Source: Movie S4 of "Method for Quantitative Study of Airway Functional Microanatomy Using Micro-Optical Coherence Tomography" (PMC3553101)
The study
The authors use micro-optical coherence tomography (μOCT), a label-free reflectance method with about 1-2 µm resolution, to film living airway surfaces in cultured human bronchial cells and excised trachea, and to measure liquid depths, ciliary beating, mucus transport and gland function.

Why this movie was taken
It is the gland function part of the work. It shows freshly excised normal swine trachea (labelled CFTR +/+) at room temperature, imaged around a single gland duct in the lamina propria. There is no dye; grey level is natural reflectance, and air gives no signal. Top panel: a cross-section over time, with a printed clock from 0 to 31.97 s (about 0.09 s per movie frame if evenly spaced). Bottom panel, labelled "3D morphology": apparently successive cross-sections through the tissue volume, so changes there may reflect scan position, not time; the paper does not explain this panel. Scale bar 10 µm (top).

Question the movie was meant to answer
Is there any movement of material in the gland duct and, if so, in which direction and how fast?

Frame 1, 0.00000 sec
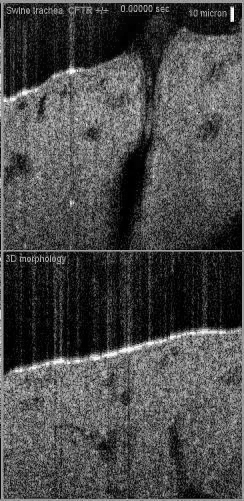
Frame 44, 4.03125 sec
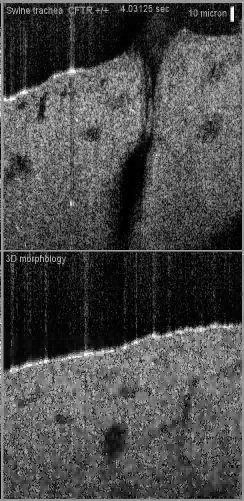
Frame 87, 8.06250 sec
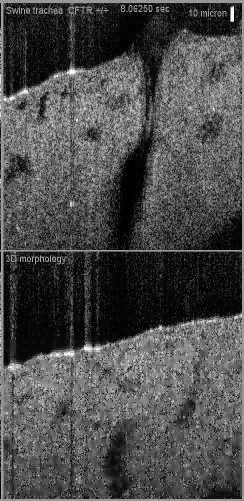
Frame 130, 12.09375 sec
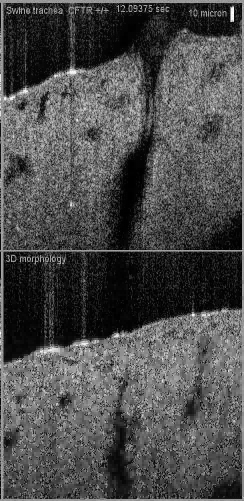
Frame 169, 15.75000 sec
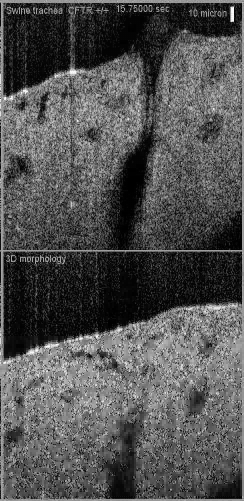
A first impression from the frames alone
A mucus-like plug moves outward as one body through a duct whose walls do not narrow. Seen: pale strands in the neck keep their pattern while shifting toward the surface. The notes measured about 14-15 µm in 32 s. A low-scattering lower neck is left behind, while duct calibre and neighbouring tissue texture hold. Inference: the gland transports condensed mucus as a solid-like strand, driven from deeper in the gland or by fluid drag, not by local squeezing of the duct. This answers the question the movie was meant to answer, and it shows gland output label-free.

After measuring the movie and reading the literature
Mucus plug creeps outward in gland duct
In the one pig windpipe gland duct filmed, a strand of mucus creeps about 13 micrometres toward the surface in 32 seconds, speeding up and then nearly stopping, while the duct walls stay almost still; the outward movement is what the source paper filmed and reported, and what drives it is untested.

What drives mucus out of an airway gland was not tested here: no tracer, label or drug, and one duct (1 of 1) in one 32 s run. What can be said is how the material moved.

Pale material in the duct neck moves outward. Kymographs show sloping tracks only within the lumen, beside flat tracks in both walls. The core strand travelled 19.9 pixels, about 12.8 µm, relative to nearby tissue. Tissue drift was about one pixel, in the opposite direction, and odd and even frames agree. The observation survives its main refutation test.

'One body' holds only for the core lane, whose front, middle and rear moved 20-21 pixels together, without lag and with little length change. The lane beside it moved half as far, the faint strand above about an eighth, and the funnel base barely. Some slowing is expected, because the lumen widens fourfold by row 70 and tenfold by row 60. Against a solid strand, its texture correlation falls close to the noise peak within about 5 s while the wall's persists, and first-to-last matching fails. 'Plug-like' is fair; 'solid-like' is not shown.

Motion is uneven: nearly at rest near 6 s, a first maximum near 12 s, 0.87 µm/s near 19-20 s, 0.08 µm/s at the end. The neck around the strand does not narrow. Apparent narrowing lower down may be drift or real. The tail leaves a dark lumen behind, and the 3D stack independently shows a bright core above a dark lumen. Slower material ahead and dark lumen behind favour a push from deeper in the gland, at about 60%. The timing test meant to separate push from pull did not decide. An out-of-plane pull, sideways passage of an oblique strand and squeezing below the neck remain possible.

The paper presents Movie S4 and Fig. 6 as mucus extrusion through this duct, with a calculated flow. The passages found do not give the time course, internal gradient or wall control. Later authors speculated that pig gland mucus is pushed, and human mucus perhaps pulled by duct cilia; surface strands in pigs are pulled by cilia. Lumen and speed here imply roughly 2 pL/min, about 40 times below the paper's 95 pL/min average, but with assumed scales and a three-sample average this is only a query.

The human duct movie showed no movement in 5 s but could hardly have resolved it, so repetition is untested. The main result is real and the authors' own; the uneven speed and gradient are modest additions from one duct.

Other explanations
1. Tissue or stage drift: rejected; about 1 px and opposite in sign.
2. Oblique strand carried sideways through the imaging plane: about 10%. For: strand texture fades faster than wall. Against: texture, tip and tail move outward together and the tail also ends in the 3D stack. The plane was not followed in 3D over time, so not excluded.
3. Pull from above, by cilia or a tethered strand partly out of plane: about 15%. For: wild-type pig strands are pulled by cilia on the surface (PMC9060506); front and rear start together. Against: visible material above moves far less.
4. Squeezing of the duct below the neck: about 10%. For: apparent narrowing at rows 135-150. Against: the neck does not narrow; contractile actin stain is in acini, not ducts, of pig glands (PMC8794846).
5. Relaxation after handling or a pressure change: about 5%, untested.
Within the push reading, fluid secretion and contraction deep in the gland cannot be separated.

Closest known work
Nearest: PMC3553101 (opened, source): same duct, same outward mucus. Left as new: the uneven time course, the within-duct speed gradient, the wall control and the dark lumen behind, in one duct.
PMC8794846 (opened): speculates that secretion pressure and myoepithelial contraction push mucus up pig ducts while cilia may pull it in human ducts; no in-duct motion in the passages read.
PMC5596833 (opened): piglet MUC5B bundles emerge from gland openings and move intermittently at about 0.34 mm/min on the surface; not inside the duct.
PMC9762774 (opened): contraction of myoepithelial cells promotes gland mucus ejection.
PMC9060506 (opened): wild-type strands are pulled by cilia and break; CF strands recoil.
PMC10597513 (opened): μOCT of rat glands, plugging and stasis in CF ducts.
PMC7541087 (opened): pig gland mucus emerges as strands.
PMC3419645 (opened): stimulated pig glands 1.9-3.3 nL/min.
PMC3164206 (opened): unstimulated piglet nasal glands under 2 pL/min.
PMC10022022 (opened): gland MUC5B forms bundled strands while passing the duct.

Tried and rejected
Front-versus-rear timing and strain, to separate push from pull: no lag, little strain, undecided. Whole-run texture match of the strand failed (best shift -3 px, r 0.45), and long-lag matching gave shifts too small and scattered to trust; net motion therefore rests on stepwise tracking, split halves, tip and tail positions and kymographs. A first registration script failed and a straightened-axis lag test stopped at its wall control; replaced by checks. Large sign-changing velocities at rows 65-72, x 152-157 lie in dark lumen and were discarded as noise. Threshold calibre failed at row 120 and is unreliable at row 105, where the strand is taken for wall. The lower panel is a spatial scan (best match to the upper panel at slice 263), used only for anatomy.

